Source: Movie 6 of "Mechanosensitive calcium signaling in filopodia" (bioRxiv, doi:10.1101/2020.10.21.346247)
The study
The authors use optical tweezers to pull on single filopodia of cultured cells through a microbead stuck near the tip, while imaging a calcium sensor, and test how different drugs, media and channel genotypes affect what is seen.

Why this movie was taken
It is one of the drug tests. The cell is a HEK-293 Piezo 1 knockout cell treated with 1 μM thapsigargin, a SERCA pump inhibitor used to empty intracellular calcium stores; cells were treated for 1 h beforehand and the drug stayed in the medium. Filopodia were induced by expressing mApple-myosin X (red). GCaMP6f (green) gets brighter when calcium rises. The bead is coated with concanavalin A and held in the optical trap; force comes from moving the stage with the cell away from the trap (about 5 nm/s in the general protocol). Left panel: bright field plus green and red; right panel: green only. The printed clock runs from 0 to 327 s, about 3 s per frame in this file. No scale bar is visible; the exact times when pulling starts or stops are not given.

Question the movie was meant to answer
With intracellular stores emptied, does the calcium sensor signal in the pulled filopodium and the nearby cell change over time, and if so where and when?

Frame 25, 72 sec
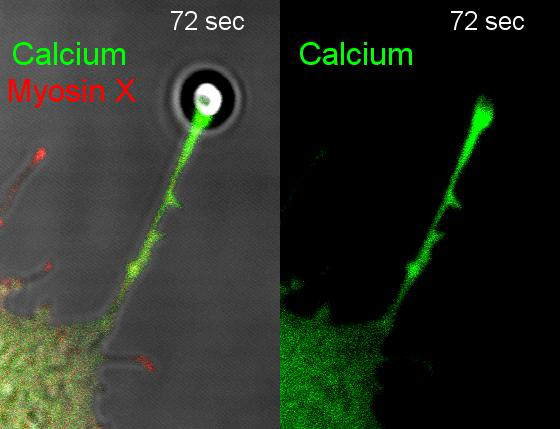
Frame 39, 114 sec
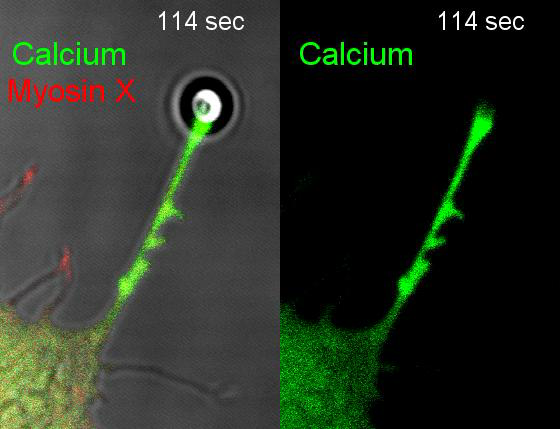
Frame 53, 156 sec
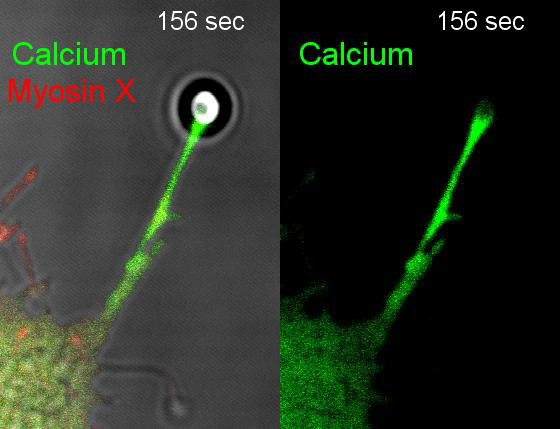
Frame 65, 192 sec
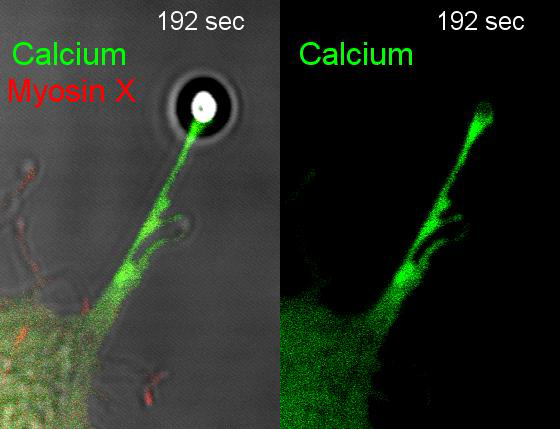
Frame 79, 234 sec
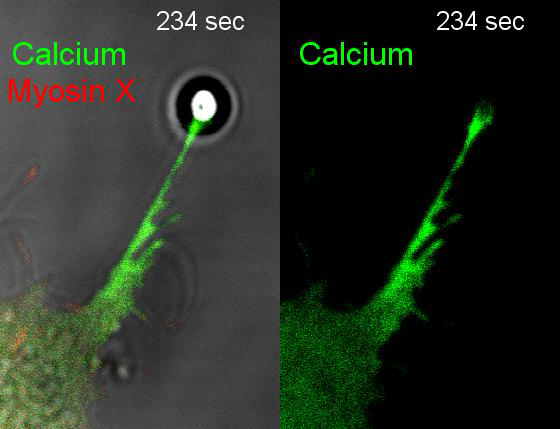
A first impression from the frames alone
Large repeated calcium pulses occur without Piezo1 and after prolonged SERCA block. Seen: irregular pulses with steep falls and rises, first in the shaft and later in the base, in a Piezo1-knockout cell under thapsigargin. Untethered filopodia stay mostly faint. Known: ER-based oscillations normally need SERCA to refill the stores. Inference: entry through another plasma-membrane channel is the simplest source. Calcium-dependent inactivation or a mechanical stick-slip cycle could set the rhythm. Store-operated entry is a serious alternative because the treatment itself promotes it. Store depletion is not verified here.

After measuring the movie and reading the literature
Pulled filopodium flashes calcium with stores blocked
In one filmed cell lacking the force sensor Piezo1, a pulled finger-like protrusion flashes calcium repeatedly despite a drug meant to empty the cell's internal stores, which the authors themselves show, plot and report for 12 of 15 tests.

What this movie cannot test comes first: whether the stores were empty, and which channel carries the calcium in the drug. No experiment in the paper combines thapsigargin with calcium removal, an L-type blocker or an Orai blocker, and Figure 5 has no unpulled thapsigargin group.

The pulses themselves are real in this one filopodium. The tip of the pulled protrusion starts flashing at about 33 s, the shaft brightens abruptly at 72 s and the base by 102 s, so activity begins earlier and nearer the bead than the first reader wrote. Around 129-132 s the proximal shaft drops to a quarter and recovers fivefold between consecutive frames, with a sharp bright-field image, little displacement and no matching dip in the distant cell. Untethered filopodia remain faint. The 96 s rise coincides with a small scene shift, the cell moves or defocuses around 150-165 s, and the late base is a partly saturated plateau rather than separate pulses, so later amplitudes are less secure. The file keeps one frame in six of a 2 fps recording; the rhythm cannot be judged from it.

Other movies agree. Three of three pulled knockout filopodia without thapsigargin signal, strongly repeating in Movie 4; the one EGTA shaft is flat; the one unpulled bead-bound filopodium shows no pulses.

Calcium entry from the medium, independent of Piezo1 and of a working store pump, is the simplest account, and it is the authors' own. They report 12 of 15 responding cells in thapsigargin and loss in 10 of 10 EGTA filopodia, plot this very filopodium in Figure 3C with its oscillations named in the caption, and find no significant difference in signal maximum from untreated cells. L-type channels are implicated by amlodipine, but a filopodium in that drug can still oscillate in much the same way (Figure 4D-F), which lowers my confidence that they are the main route here. Store-operated entry stays possible; pulses in untreated cells make it unlikely as the main source (inference).

Bead steps do not track later calcium changes, and oscillations are reported to outlast the trap force, so stick-slip is an unlikely pacemaker, though sampled coarsely. Channel inactivation is untested.

The nearest paper beyond the source links L-type channels to filopodia (PMC5146291); stem cells pulled without external calcium oscillate from stores, and thapsigargin stops them (PMC4337650). Nothing in the observation is new relative to the source.

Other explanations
1) Store-operated (Orai/TRPC) entry as main route, 0.15. For: thapsigargin promotes it, EGTA would remove it too, and amlodipine does not always abolish signals. Against: pulses occur without the drug (Movie 4), signal maximum is not raised by it (Fig. 5), untethered filopodia in the same drug stay faint. 2) Residual store release, 0.05. For: depletion unverified. Against: 1 h of drug; loss in EGTA. 3) Mechanical stick-slip as pacemaker, 0.1. For: the largest bead step (1.8 px, 69 s) is one frame before the first shaft-wide pulse, n=1. Against: later absolute bead step versus shaft change r=-0.13, p=0.37; paper's Fig. 2C continues with the trap off. Weak test: 3 s sampling, no force record. 4) Focus, motion or thickness artefact, 0.03 for the 72-135 s pulses; an unknown share of later base brightness. 5) Calcium-dependent inactivation as pacemaker: untested, cannot tell.

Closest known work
Nearest is the source preprint 10.1101/2020.10.21.346247 (opened): same movie and conclusion; nothing is left as new in the observation. PMC5146291 (opened, passages): L-type channels bring calcium to filopodia tips and act through calpain-1; no trap pulling or thapsigargin pulses in the passages read. PMC4337650 (opened, passages): tweezer traction on beads gives whole-cell oscillations in human mesenchymal stem cells; without external calcium these come from the ER and thapsigargin abolishes them, the opposite source. PMC9414478 (opened, passages): store-operated entry after CPA changes filopodia prevalence via TRP/STIM; it also notes STIM inhibits L-type channels; no pulling found. PMC12341962 (abstract only, not opened): oscillations in HEK293 lacking SOCE.

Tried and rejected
Focus loss or scene jumps at the 72, 93, 129 and 132 s changes. Whole-field dimming (distant cell 100.6 at 129 s between 104.4 and 105.4). Fixed period (none, undersampled). Stick-slip (no relation at 3 s sampling). Red as a clean thickness control: rejected, it tracks green. First trace script crashed and gave only the panel offset; rerun as a check. First Movie 4 regions missed the filopodium and read zero; redrawn, they detect clear pulses, which is the positive control for the flat EGTA shaft, though display scales differ. In Movie 1 a region of other filopodia shows one x4.4 step; not pursued, drifting beads cross the field.

